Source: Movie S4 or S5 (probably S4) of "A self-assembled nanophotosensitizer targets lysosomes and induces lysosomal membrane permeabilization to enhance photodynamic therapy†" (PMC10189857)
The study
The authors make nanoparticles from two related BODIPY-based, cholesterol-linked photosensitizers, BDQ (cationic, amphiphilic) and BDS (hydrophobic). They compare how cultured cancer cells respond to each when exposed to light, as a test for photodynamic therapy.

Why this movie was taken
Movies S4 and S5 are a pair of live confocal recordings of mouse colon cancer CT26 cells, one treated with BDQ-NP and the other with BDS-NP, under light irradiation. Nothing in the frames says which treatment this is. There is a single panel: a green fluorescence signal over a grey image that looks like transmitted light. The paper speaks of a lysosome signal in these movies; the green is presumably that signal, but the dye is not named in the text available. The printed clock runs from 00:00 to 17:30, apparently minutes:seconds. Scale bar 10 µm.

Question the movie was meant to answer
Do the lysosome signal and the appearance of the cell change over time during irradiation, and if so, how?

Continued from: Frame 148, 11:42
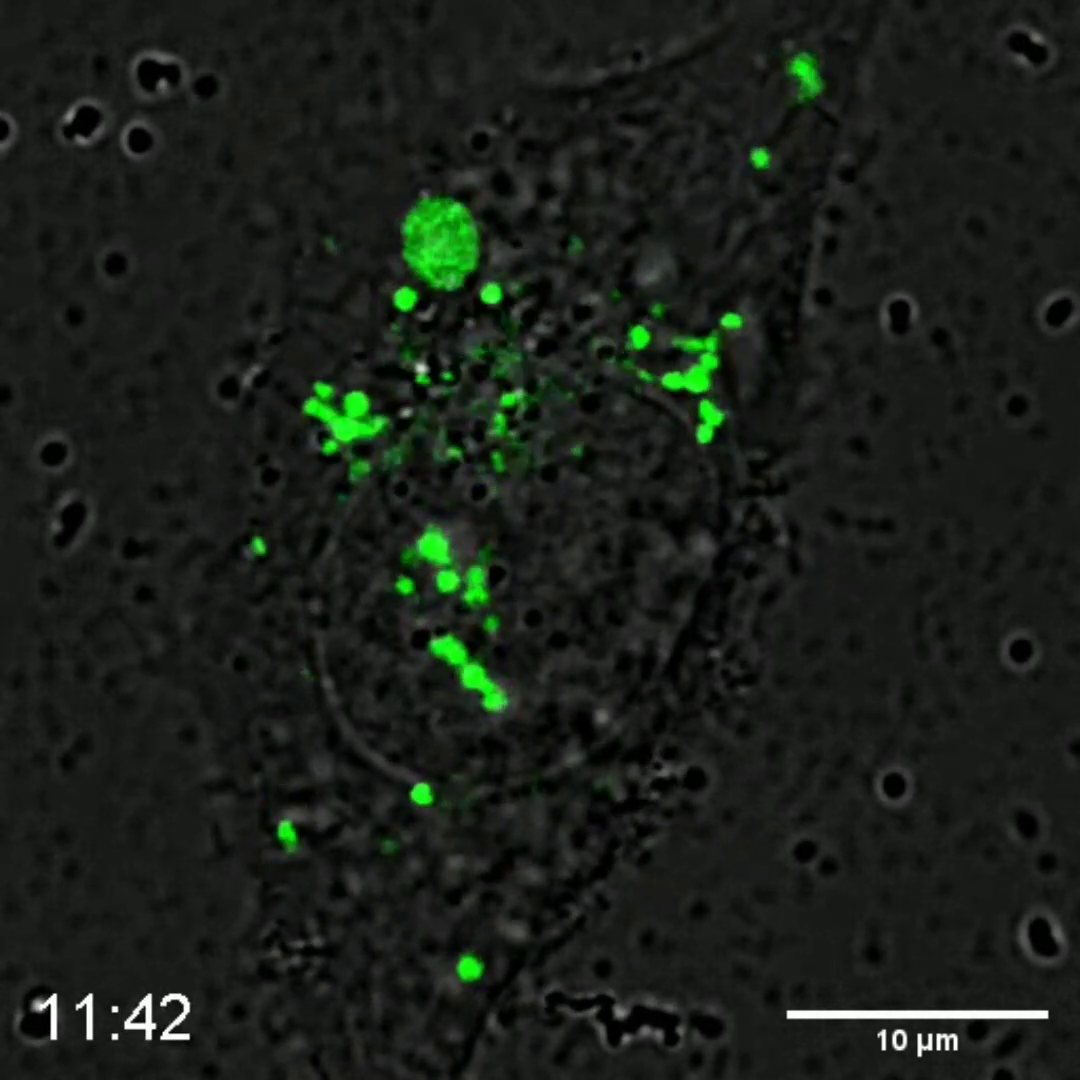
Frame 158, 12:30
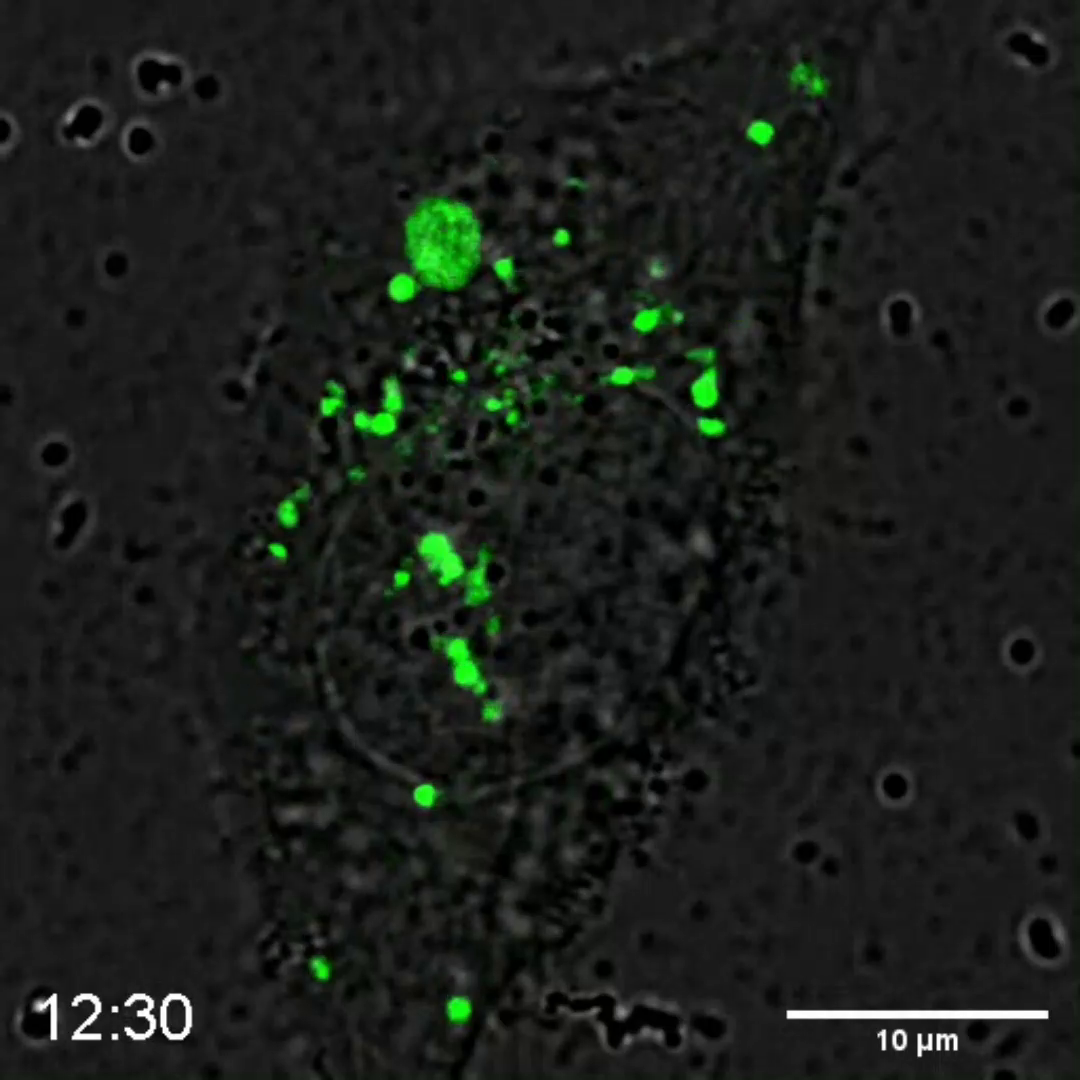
The cell is loosening both perinuclear clusters and sending individual lysosomes outward, with their membranes still apparently sealed: the label remains punctate and gains no broad haze. In the lower cytoplasm, one lysosome seems to jump almost 3 µm outward between 11:42 and 11:48, about 0.45 µm/s, halts, then advances in short steps, covering nearly 3 µm more by 12:30. A fast run followed by stop-and-go progress fits a kinesin-driven stretch giving way to brief runs or drag, and implies the cell still has ATP.

The packed group beside the nucleus opens into a row by 12:06 and splits by 12:30, while the shoulder's branched mass becomes a chain, then breaks apart, so both were mostly tethered. A punctum brightens gradually near the lateral edge, probably by entering focus.

A lysosome touches the large body again, which neither grows nor brightens, so contact remains reversible. The distal peripheral lysosome dims into smaller spots; defocus or fission is likely, though leakage from it cannot be excluded. No blebs form.

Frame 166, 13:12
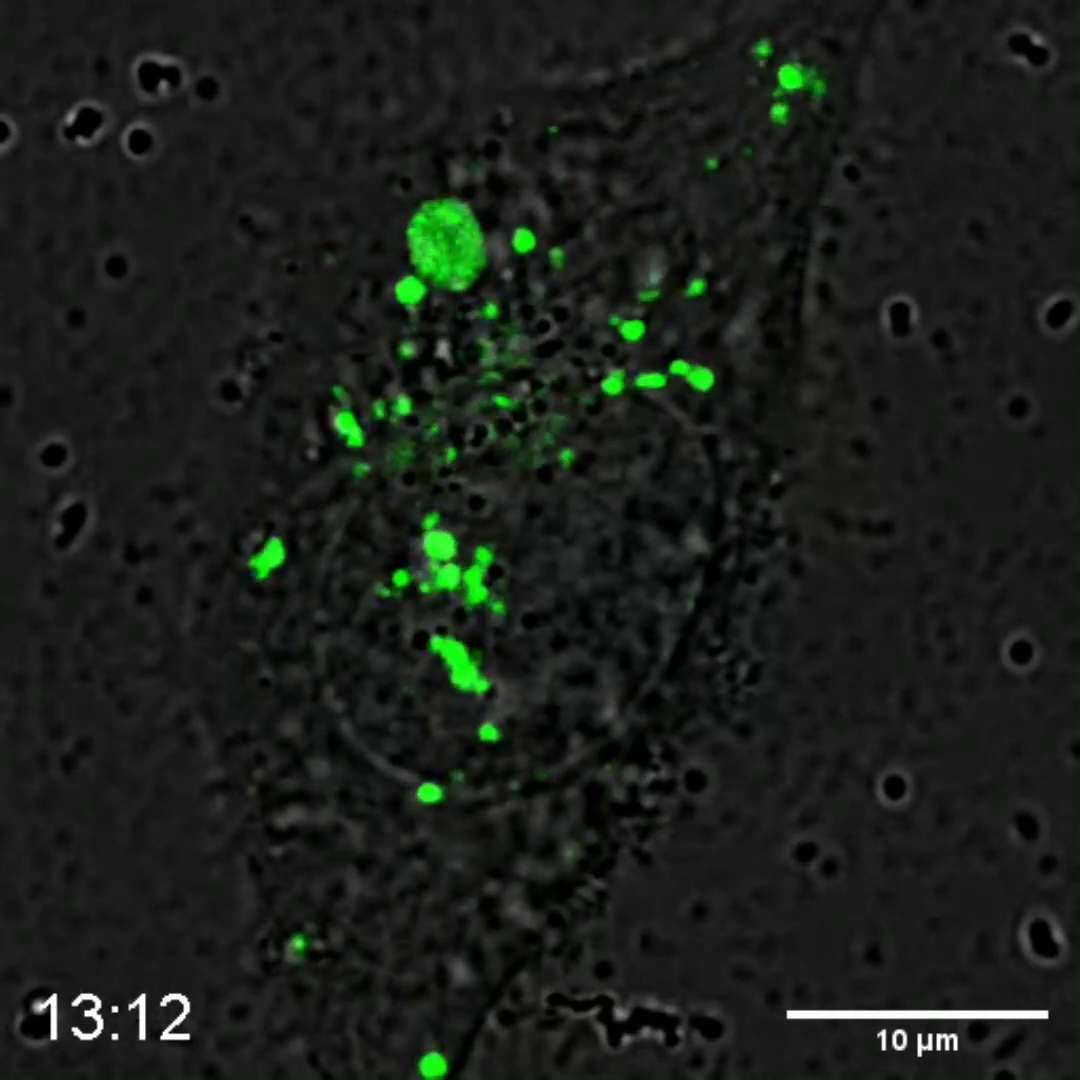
The cell is reassembling clusters on both sides of the nucleus while single lysosomes keep moving outward, and most lysosomes still appear sealed. At the shoulder, the scattered group reforms as a chain along the nuclear rim by 12:54 and keeps that line. On the other side, the row separates into rounded lysosomes by 12:48, then some pack into a short rod. Nearby, two lysosomes join by 12:48 as a two-lobed pair and drift outward together, tethered or beginning to fuse.

In the lower extension, a lysosome jumps about 1.6 µm outward in roughly 12 seconds, then barely moves, again consistent with kinesin bursts and continuing ATP supply. The distal peripheral signal brightens again by 12:48, making refocusing or regrouping likelier than the leakage I left open.

Between the large body and nucleus, the faint mesh includes softer patches. Out-of-focus endolysosomes would explain them; slight local leakage cannot be excluded, but no haze spreads. The large body keeps its size, and no blebs form.

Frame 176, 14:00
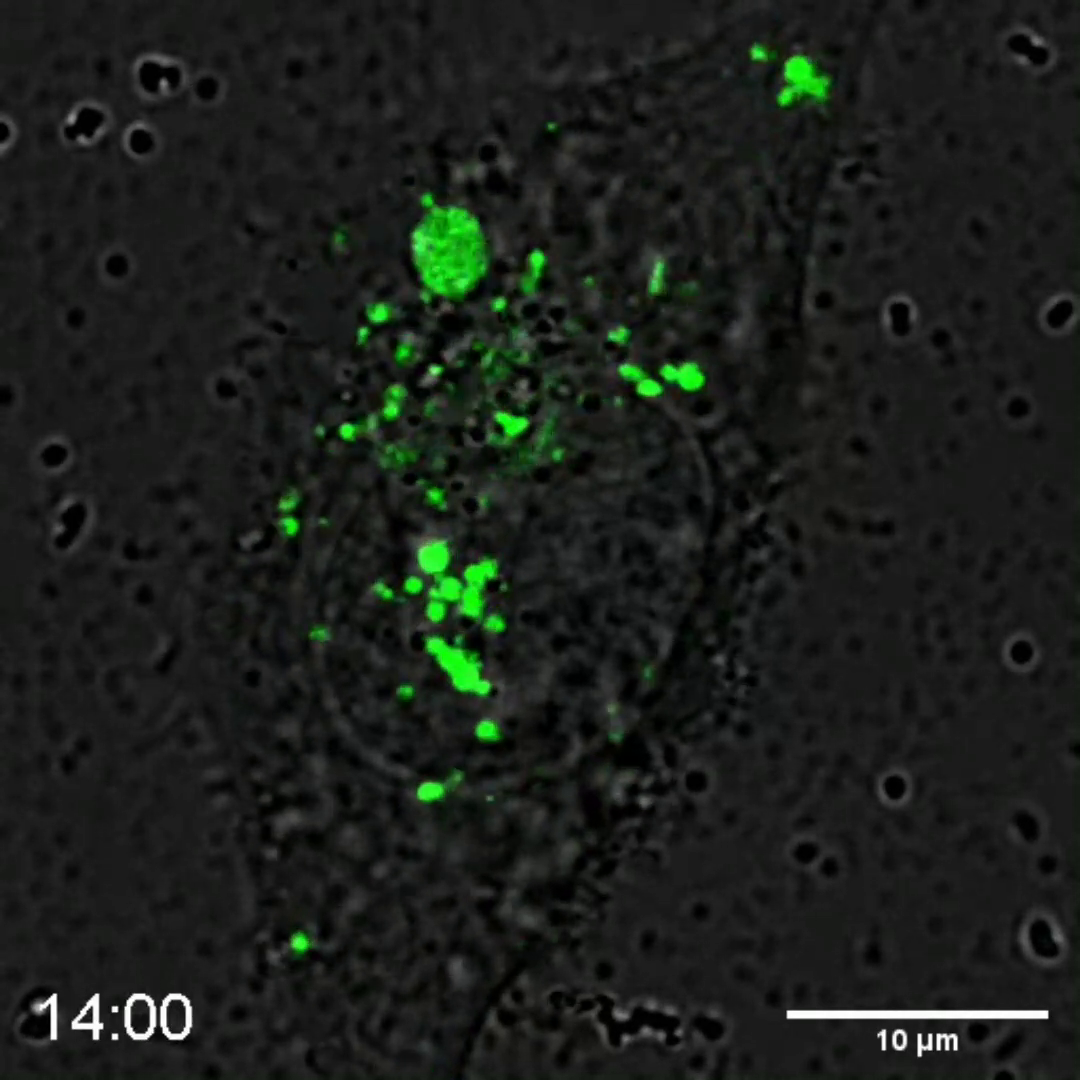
The cell is dispersing one perinuclear group into many smaller lysosomes, and the label still stays largely punctate at fourteen minutes. Beside the nucleus, the short rod breaks up around 13:30 and leaves scattered round puncta by 13:42. The separation fits untethering, with some fission possible. The two-lobed pair farther toward the lateral edge stays together until about 13:30, drifts nearly 2 µm inward and looks like a single punctum by 13:42, through overlap or fusion. It fades sharply at 13:48 and reappears as two small spots from 13:54, one of them bright again by 14:00. That recovery favours tethered lysosomes dipping out of focus over fusion or leakage.

The large body's docked neighbour holds until 13:30, seems smaller and partly beneath the body by 13:42, and is gone by 14:00. Slow merging is possible, but the body does not grow, so movement out of focus is as likely. Within the mesh, a branched lysosomal structure brightens by 13:42 and persists, perhaps clustered endolysosomes; the soft patches remain local.

By 14:00 two signals above the shoulder chain are elongated, either tubules or lysosomes moving during the scan. The shoulder chain keeps its place, the distal peripheral lysosomes regroup, and no blebs form.

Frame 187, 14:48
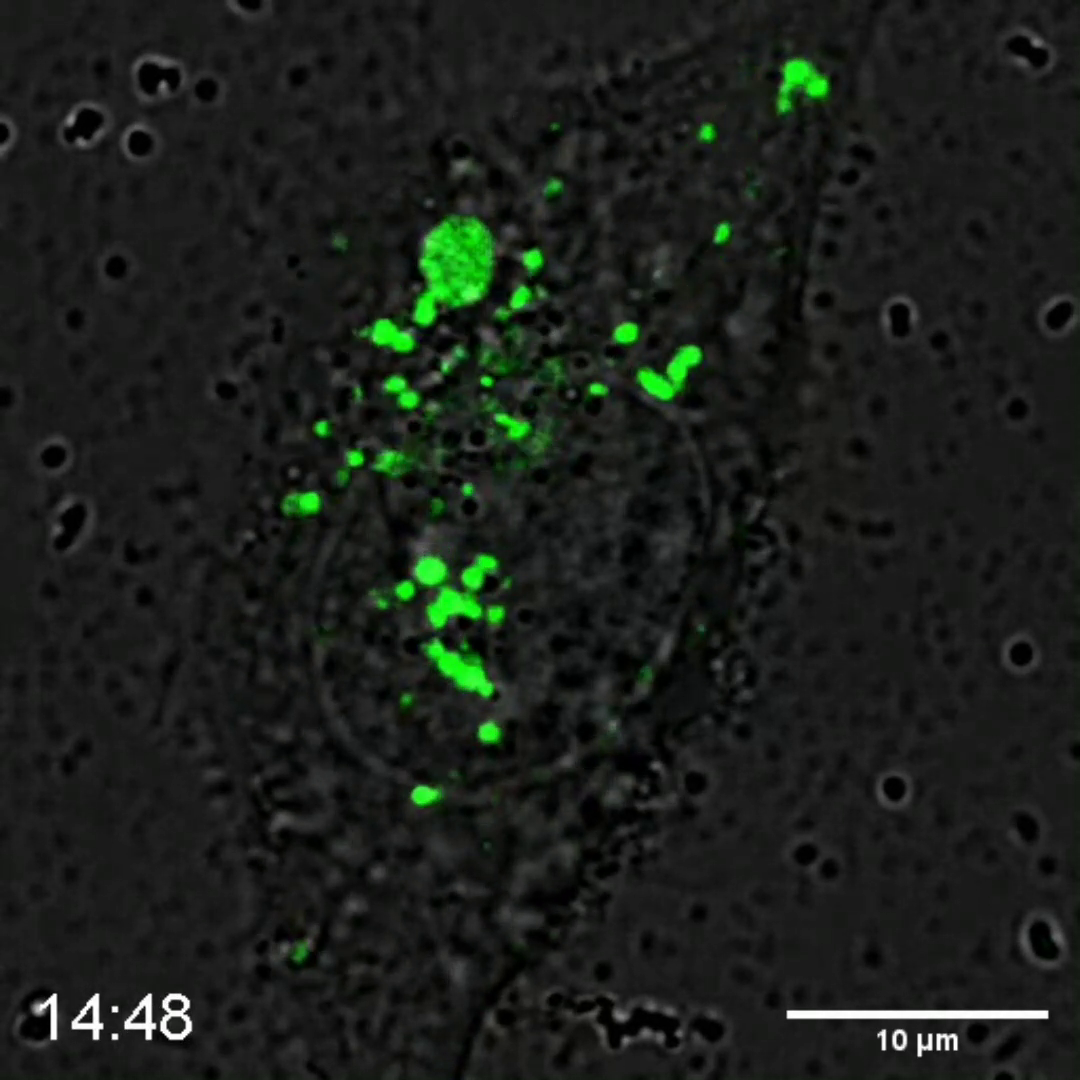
The cell is regrouping lysosomes beneath the large body and still running single ones through the periphery, with most apparently sealed. A lysosome reappears at the large body's edge by 14:06 and stays. If it is the lost neighbour, defocus explains that loss better than the slow merging I suggested. Nearby, others gather into a tight row by 14:30, presumably tethered.

After 14:30 a lysosome beyond the shoulder runs almost 3 µm outward in 18 seconds, consistent with kinesin and continuing ATP supply, while another below the distal group moves inward. The longest elongated signal gives way to rounded puncta by 14:06, favouring motion during the scan over a tubule. The shoulder chain folds into two touching rods, and the perinuclear puncta partly repack.

At the lateral edge, the two dim spots become a brighter unit with a faint partner, weakening the case for leakage. The lysosome in the lower extension fades without visible haze, probably through defocus, though leakage remains possible. The soft patches stay local, and no blebs form.

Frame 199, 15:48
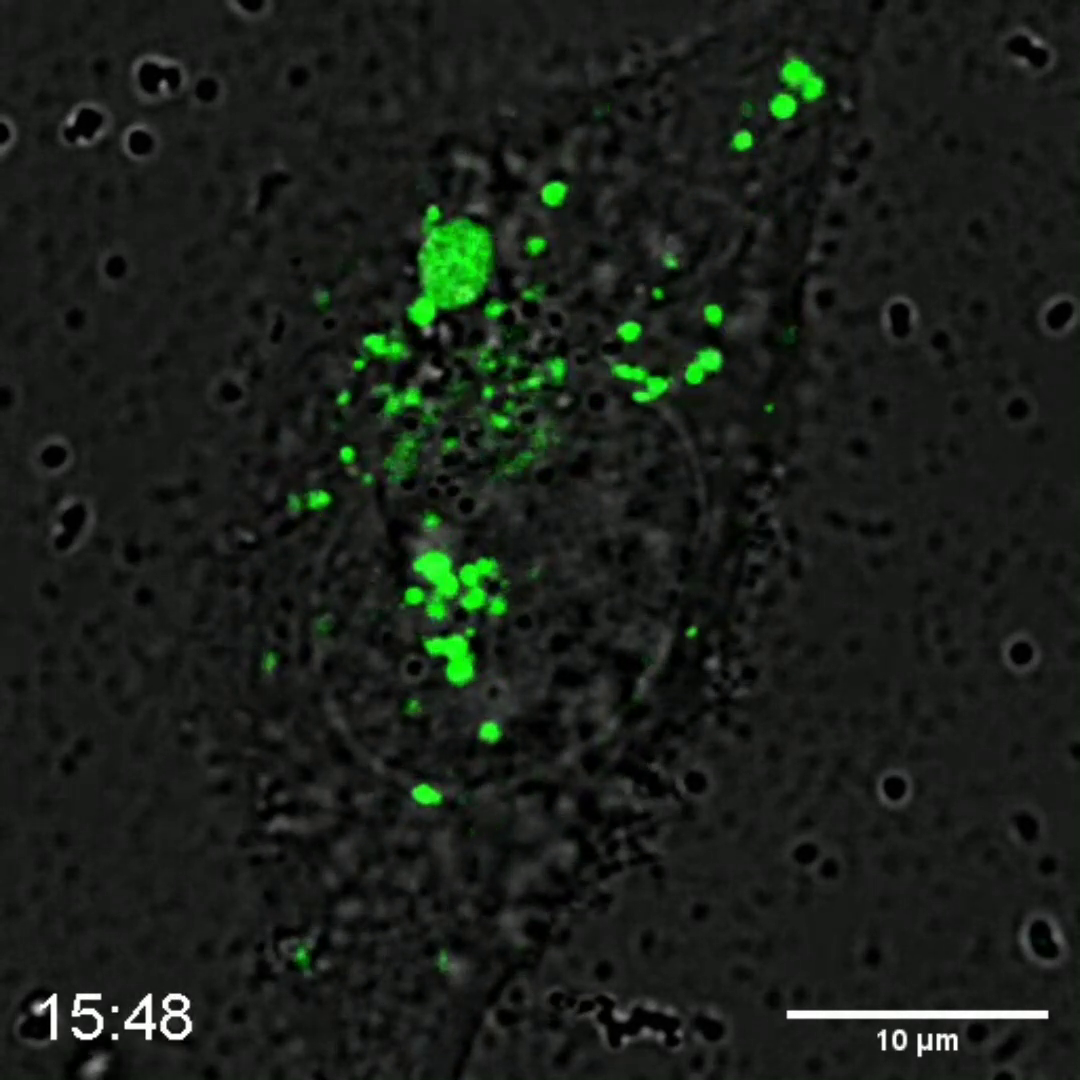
The cell is drawing out its shoulder cluster and separating the distal one, while its lysosomes still appear mostly sealed nearly sixteen minutes in. One shoulder rod holds its shape until 15:30, then stretches into a thin, branched line by 15:48. This could be lysosomes strung along a track or tubules pulled out by motors; at this resolution they look alike. The distal group opens into three round lysosomes, so it was mostly tethered, and another creeps about 1.5 µm toward it, consistent with continuing outward transport.

Between the large body and nucleus, the mesh gains fine puncta and short threads, suggesting more small or tubular endolysosomes in focus, though limited leakage in the soft patches remains possible. The nucleus gains no haze.

The large body's neighbour is lost by 15:12 and back by 15:30, again favouring movement or defocus over merging. The lower-extension lysosome I saw fading brightens by 15:18, dims, then returns, which favours defocus over leakage there. No blebs or rounding appear.

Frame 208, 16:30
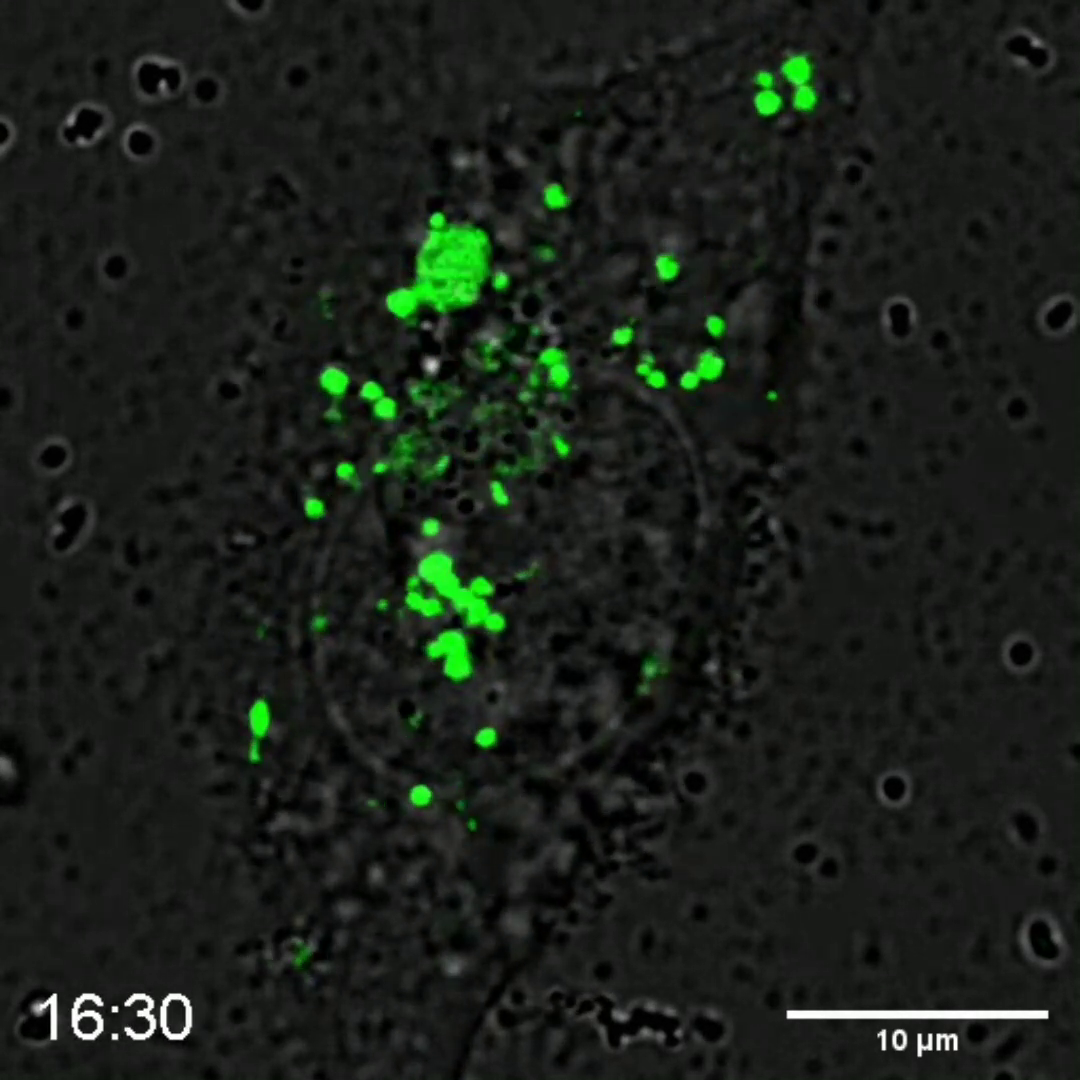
The cell is letting its shoulder lysosomes separate while it packs those over the nucleus, and most still appear sealed. The thin, branched shoulder line breaks by 16:06 into round puncta, so it was more likely a string of lysosomes than a lasting tubule, though tubule fission is possible. The main perinuclear group closes into a lobed row by 16:30.

Along the lateral edge, a lysosome brightens by 16:00 and creeps about 2 µm along the margin, while the straggler near the distal group appears to join it by 16:06. Continued transport implies ATP supply.

In the mesh below the large body, bright puncta give way to softer signal around unlabelled granules. Beside the nuclear rim, a faint patch present from about 15:54 sharpens into a bright punctum at 16:12 to 16:18, then softens again by 16:24. A patch that can become a punctum and soften again suits a lysosome or small cluster moving through the focal plane; dye released at 16:24 and bound to nearby membranes remains possible. The large body's neighbour separates, then touches again. No blebs form.

